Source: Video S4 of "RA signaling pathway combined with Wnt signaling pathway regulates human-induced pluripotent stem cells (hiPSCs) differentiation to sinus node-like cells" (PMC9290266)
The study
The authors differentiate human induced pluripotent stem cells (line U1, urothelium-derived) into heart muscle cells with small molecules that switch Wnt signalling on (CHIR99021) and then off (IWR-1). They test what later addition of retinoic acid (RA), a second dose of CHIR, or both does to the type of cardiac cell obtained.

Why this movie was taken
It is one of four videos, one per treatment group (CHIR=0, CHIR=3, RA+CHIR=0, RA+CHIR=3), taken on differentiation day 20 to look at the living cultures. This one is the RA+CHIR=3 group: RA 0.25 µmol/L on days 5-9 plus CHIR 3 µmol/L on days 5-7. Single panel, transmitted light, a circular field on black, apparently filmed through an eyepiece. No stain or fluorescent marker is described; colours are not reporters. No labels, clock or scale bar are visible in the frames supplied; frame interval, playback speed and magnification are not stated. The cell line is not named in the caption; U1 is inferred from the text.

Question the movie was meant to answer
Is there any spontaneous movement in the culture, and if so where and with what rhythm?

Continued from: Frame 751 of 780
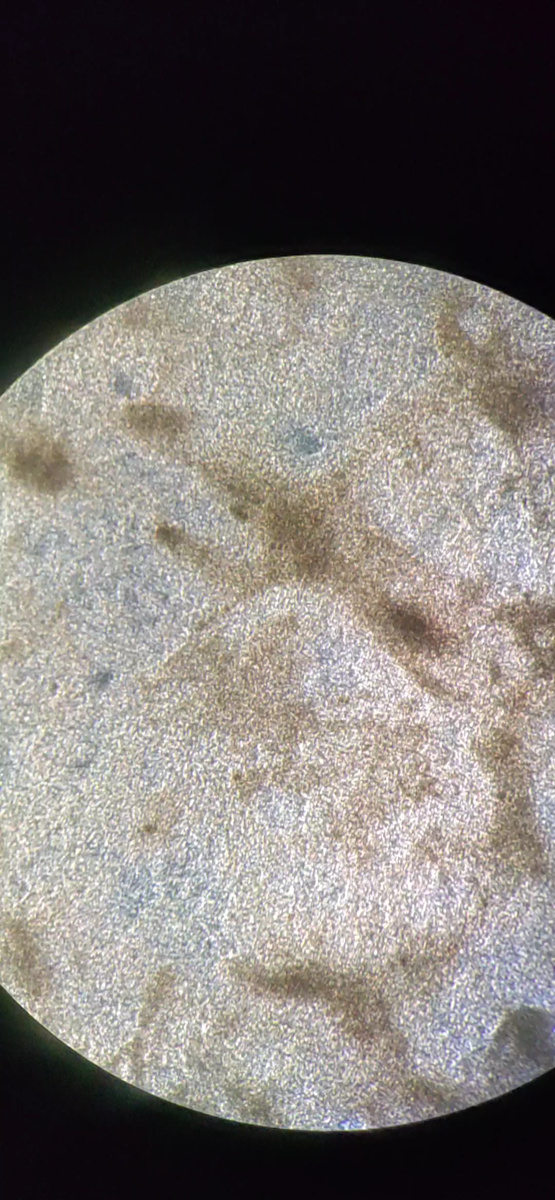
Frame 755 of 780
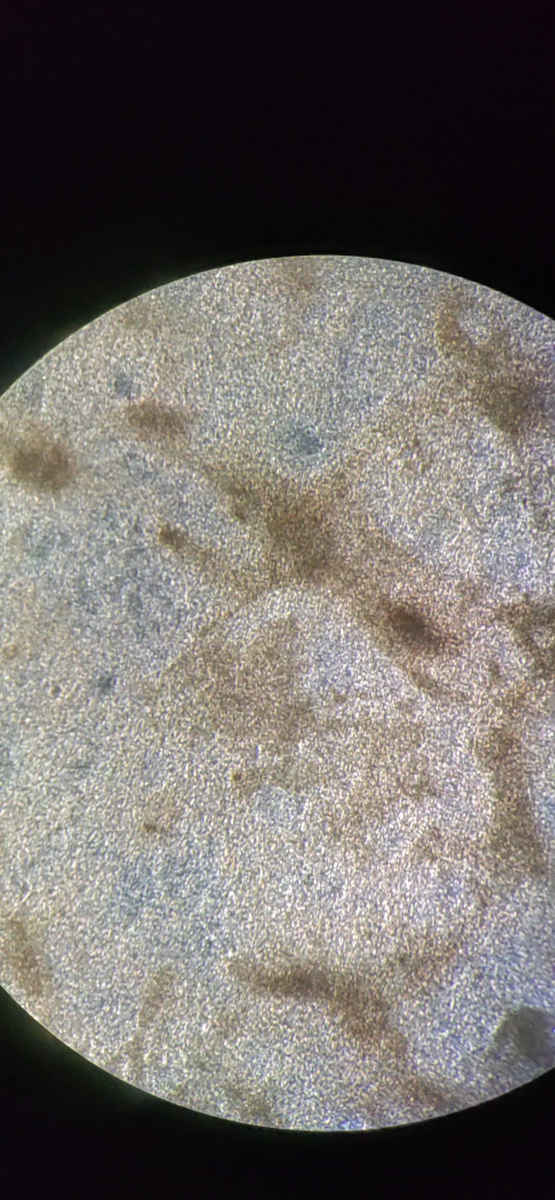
A beat already under way advances through the tissue over these few frames. The granular patch, which starts drawn toward the open sheet leading the beat, shortens and swings back, and the light wedge and ragged border beside it are pulled into it from the other side. The sheet toward the lower margin starts to follow. The sheet beyond the central mass does not move.

The patch is thus caught between the two halves of the wave: the lead sheet starts to relax as the cells further along begin to shorten. This two-way swing is what a travelling contraction does to a site it passes, whereas a patch contracting all at once would pull only toward its own centre. The movement is among the largest in the cycle, so this interval alone shows working muscle. The slight dimming reaches still and moving tissue alike and is exposure.

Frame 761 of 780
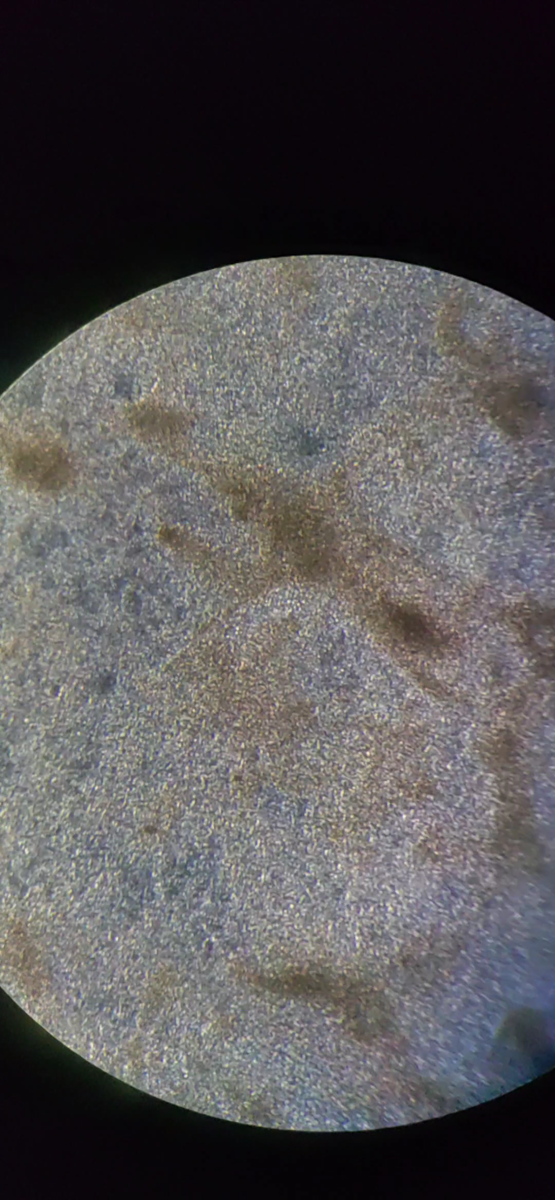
The beat leaves the granular patch and finishes in the far tissue. The sheet beside the far ridge, and more weakly the finer-grained patch near the curled ridge, shorten and are released in turn, while the granular patch and the lead sheet settle back to rest. By the end the field is quiet again.

The late contraction and release near the far ridge mark the end of the wave's path in view, six to seven frames behind the lead sheet. Thick ridge tissue there follows the sheet's pull rather than leading it, as at the other ridges. The field dims abruptly late in the interval, with haze spreading from the far edge. This covers still tissue as well and does not match the wave, so it is optical; it reduces confidence about the final relaxation near the haze but not about the beat itself.

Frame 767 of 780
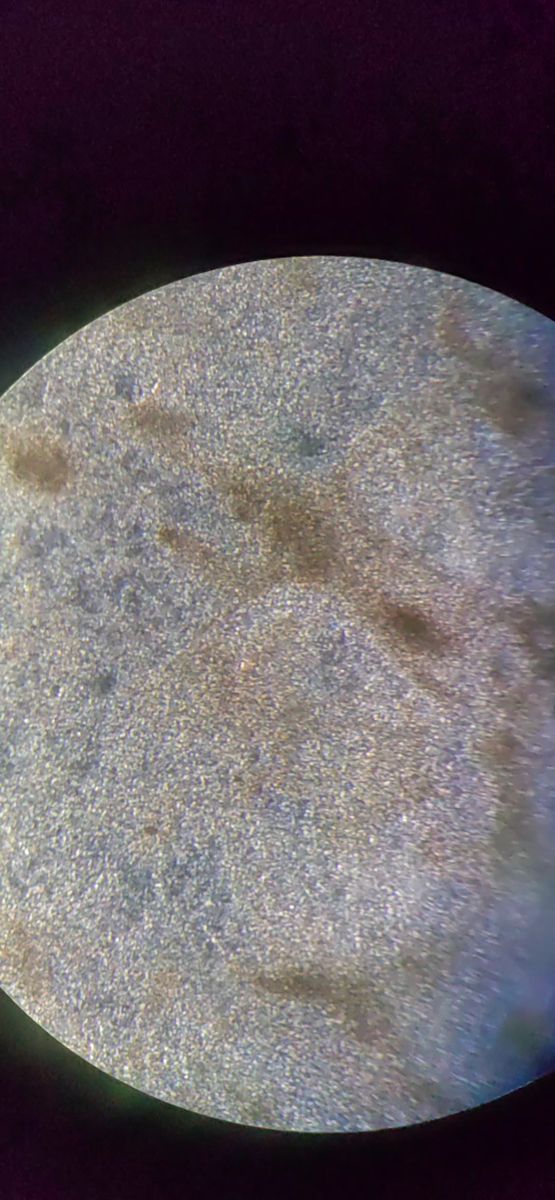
The tissue rests between beats, and only at the end does the next one begin. Most of the field, including the granular patch and the central mass, shows almost no movement, while the open sheet beside the outermost dark clump makes the first small shift of a new contraction.

This is the quiet phase in which relaxed cells recover their sodium and calcium channels and the driving cells drift back to threshold. Its length is in line with the earlier gaps, so the rhythm shows no sign of slowing. That the lead sheet stirs first again supports a fixed driving region at or beyond that margin.

The haze near the opposite edge deepens and partly clears over still tissue, so it is optical. It hides the far ridge and its neighbouring clump, which cannot be judged here, but the wave would not be expected to have reached them yet.

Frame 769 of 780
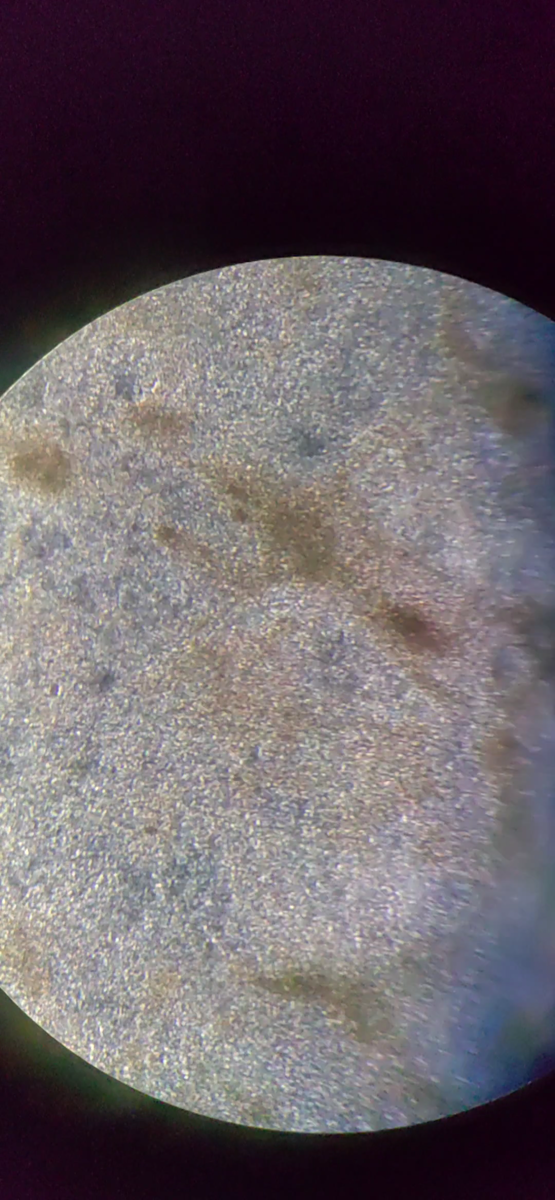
A new beat takes hold in the lead sheet. Over these two frame steps the open sheet beside the outermost dark clump shortens, and the arched margin and granular patch are drawn toward it, while the sheet beyond the central mass stays still. The cells of the granular patch are being stretched before their own turn to contract.

The pull builds within two frame steps, fast enough for actively shortening sarcomeres. At 30 frames per second, unconfirmed here, that is under a tenth of a second; atrial-like iPSC-derived muscle in other work takes about 80 milliseconds to reach peak force when paced (PMC6294072). The compact clump's softer look is separate: its grain smears toward the spreading haze, which is optical. The far ridge is too blurred to judge, so the later part of this beat cannot be followed there yet.

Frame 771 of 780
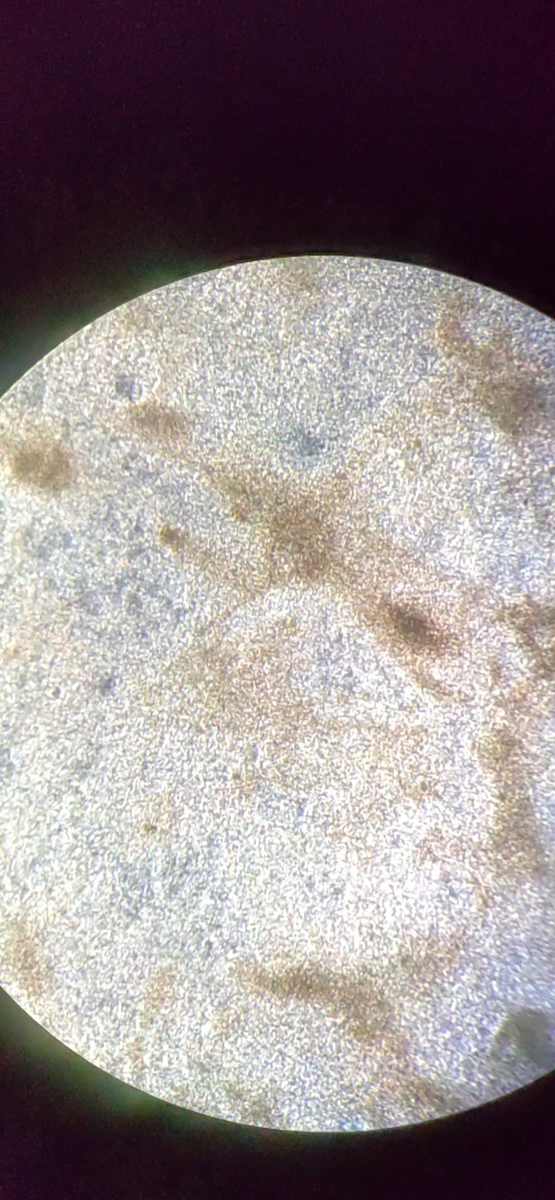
The beat passes from the lead sheet into the granular patch. The patch starts to shorten, and the open sheet that led the contraction reverses and is drawn back toward it, giving the large swing seen here. The sheet beyond the central mass remains still, and tissue near the far ridge has hardly begun to move.

The reversal reads as a handover between neighbouring cells: the lead cells are starting to relax as calcium is cleared, while the patch cells, excited slightly later, are still developing force. In engineered atrial-like muscle from iPSCs, relaxation takes about 120 milliseconds when paced (PMC6294072), so such overlap is expected.

The haze clears and the field brightens in the same two steps. That change restores the compact clump's outline without following the wave, so it is optical and separate from the contraction.

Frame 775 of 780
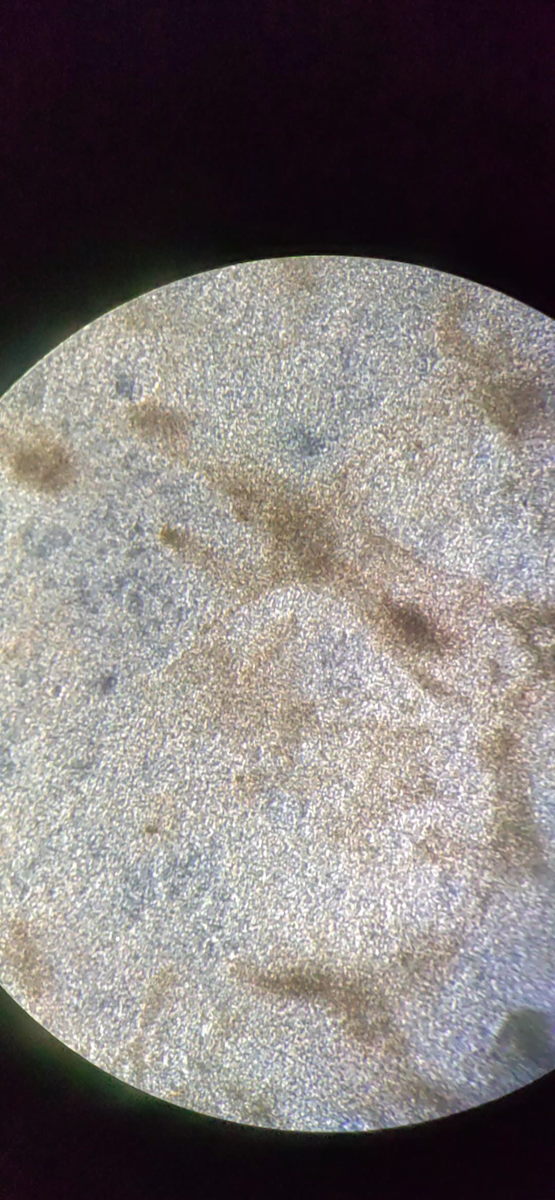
The contraction leaves the granular patch and spreads toward the far side of the tissue. The patch swings back from its displaced position early on, and the sheet toward the lower margin and the far ridge is then drawn inward. The finer-grained patch beside the curled ridge begins to move last, while the sheet beyond the central mass stays still.

This is the second half of the wave seen in earlier beats, and it appears intact after the haze, so the dimming did not accompany any loss of conduction. The delay to the far tissue probably reflects conduction through many cell-cell junctions, with some delay between excitation and shortening.

The curled ridge grows fainter as the whole field dims. Its slight movement is a tug from neighbouring cells, while its fading is exposure or defocus and does not show its own cells relaxing.

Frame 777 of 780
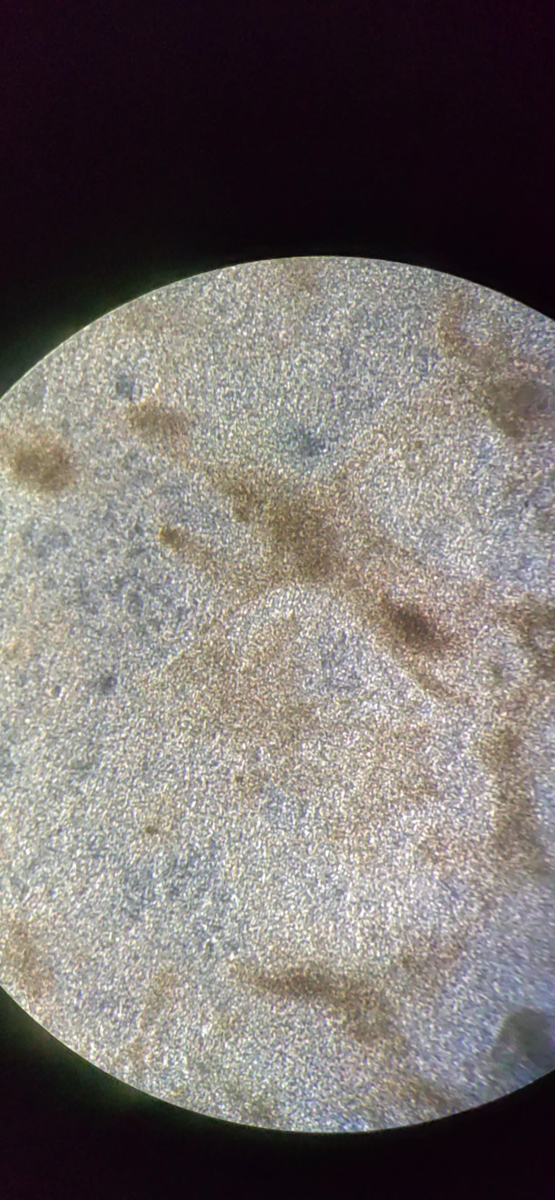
The beat ends in the tissue furthest along its path. The strip beside the far ridge and down toward the lower margin makes the largest movement now, while the granular patch and the lead sheet have almost settled and the sheet beyond the central mass is still.

The far tissue moving after the lead tissue has relaxed is the clearest mark of a travelling wave rather than one simultaneous squeeze. It also means that the net force of this culture is spread over time, since one region pulls while another lets go. The ridge curled around its thin patch regains clarity, which is focus or exposure, and moves little.

The contraction shows functional, coupled cardiomyocytes in this RA+CHIR=3 field. It does not say whether they are atrial-, ventricular- or pacemaker-like; chamber markers and action-potential recordings would be needed.

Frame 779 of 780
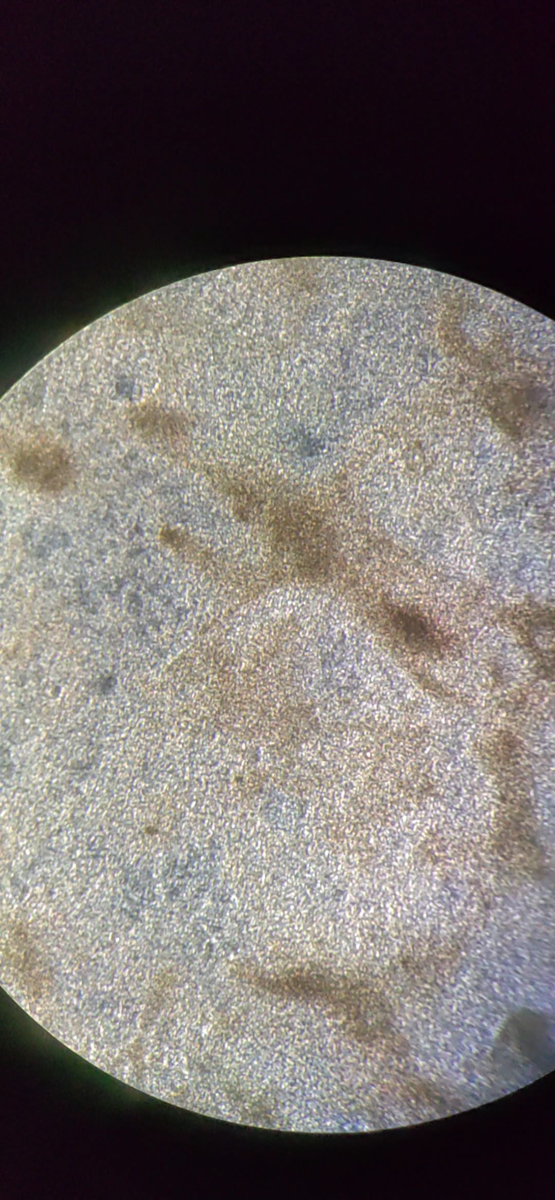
The tissue comes to rest after its last recorded beat. Only a slight release remains in the tissue near the far ridge and lower margin, and the lead sheet, granular patch, compact clump and central mass are almost still. The small changes in the clump's sharpness are therefore optical, not cells bunching together.

This stillness is the ordinary pause between beats, not arrest: it falls where the quiet phase has followed every earlier contraction. Across the movie 47 beats can be counted, including the one in progress at frame 1, at a usual spacing of about 17 frames, with a beat two to three frames early every seventh or eighth. The driving region stayed at the same side of the field throughout. What those driving cells are, and whether the source lies in view or just beyond the margin, stillness and motion alone cannot tell.

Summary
By day 20 these iPSC-derived cells form an uneven tissue: a fine-grained sheet and a granular patch, with thick ridges and clumps around a central mass (frame 1). The tissue beats by itself from the first frame to the last, 47 times in 780 frames. Each beat is a wave of shortening. It starts in the open sheet beside the outermost dark clump, crosses the granular patch three to four frames later, and ends near the far ridge and in a finer-grained patch by the curled ridge about seven frames after it began. The tissue then rests until the next beat.

The thin sheet and granular patch do the work, with the patch losing about five to six percent of its area. The ridges and clumps are mostly tugged or stretched, and the sheet beyond the central mass stays still. This order probably reflects spontaneous depolarisation in a driving region, spread of excitation through gap junctions, calcium-triggered sarcomere shortening, and relaxation as SERCA and the sodium-calcium exchanger clear calcium. The movie shows the movement, not these signals. Slow drift, later changes in tone and the haze around 761 to 769 are optical and do not stop the beat.

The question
Yes, there is spontaneous movement, and it is rhythmic. It occupies the sheet and granular patch over much of the middle and lower field and a smaller patch near the curled ridge, and always starts on the same side (for example frames 701 to 711 and 767 to 777). Beats usually come 17 frames apart, with one two to three frames early at every seventh or eighth beat (52, 168, 302, 418, 553 and 669). No clock is shown; at 30 frames per second, which is unconfirmed, the rate would be about 108 per minute. The field edge and the far sheet do not move at this rhythm, so it is not camera shake. One field cannot represent the whole culture, and beating does not show whether the cells are atrial-, ventricular- or pacemaker-like.

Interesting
1. The beat always starts beside the outermost dark clump and crosses in one direction (frames 202 to 287). I am confident of the order, but not of the source: a pacemaker-like group in view, a site beyond the margin or a loop outside the field would look similar. Voltage imaging of a wider field, ivabradine, and HCN4 and SHOX2 staining would test this.

2. Early beats recur every seventh or eighth beat and are followed by normal spacing. Two interacting driving sites or periodic early firing could explain this. My confidence in a biological cause is moderate to low, because frames dropped by the camera could shorten intervals, although the jumps fall as a new beat begins. A time-stamped recording with calcium imaging would settle it.

3. The thick ridges and central mass stretch while the thin sheet shortens (frames 302 to 393), so the darkest tissue may be largely non-muscle or may hide poorly aligned muscle. My confidence in passive stretch is good, in its cause low. Troponin T, WT1 and vimentin staining matched to a motion map would test it.

4. By the same measurement, beats come about 27 frames apart in the CHIR=0 movie and about 19 in the RA+CHIR=0 movie, against 17 here. If all were filmed at one rate, the RA-treated fields beat faster, in line with other work in which RA raised the beating rate of iPSC-derived muscle (PMC6294072). My confidence is low with one field per group and unknown frame rates; replicate wells at constant temperature would test it.

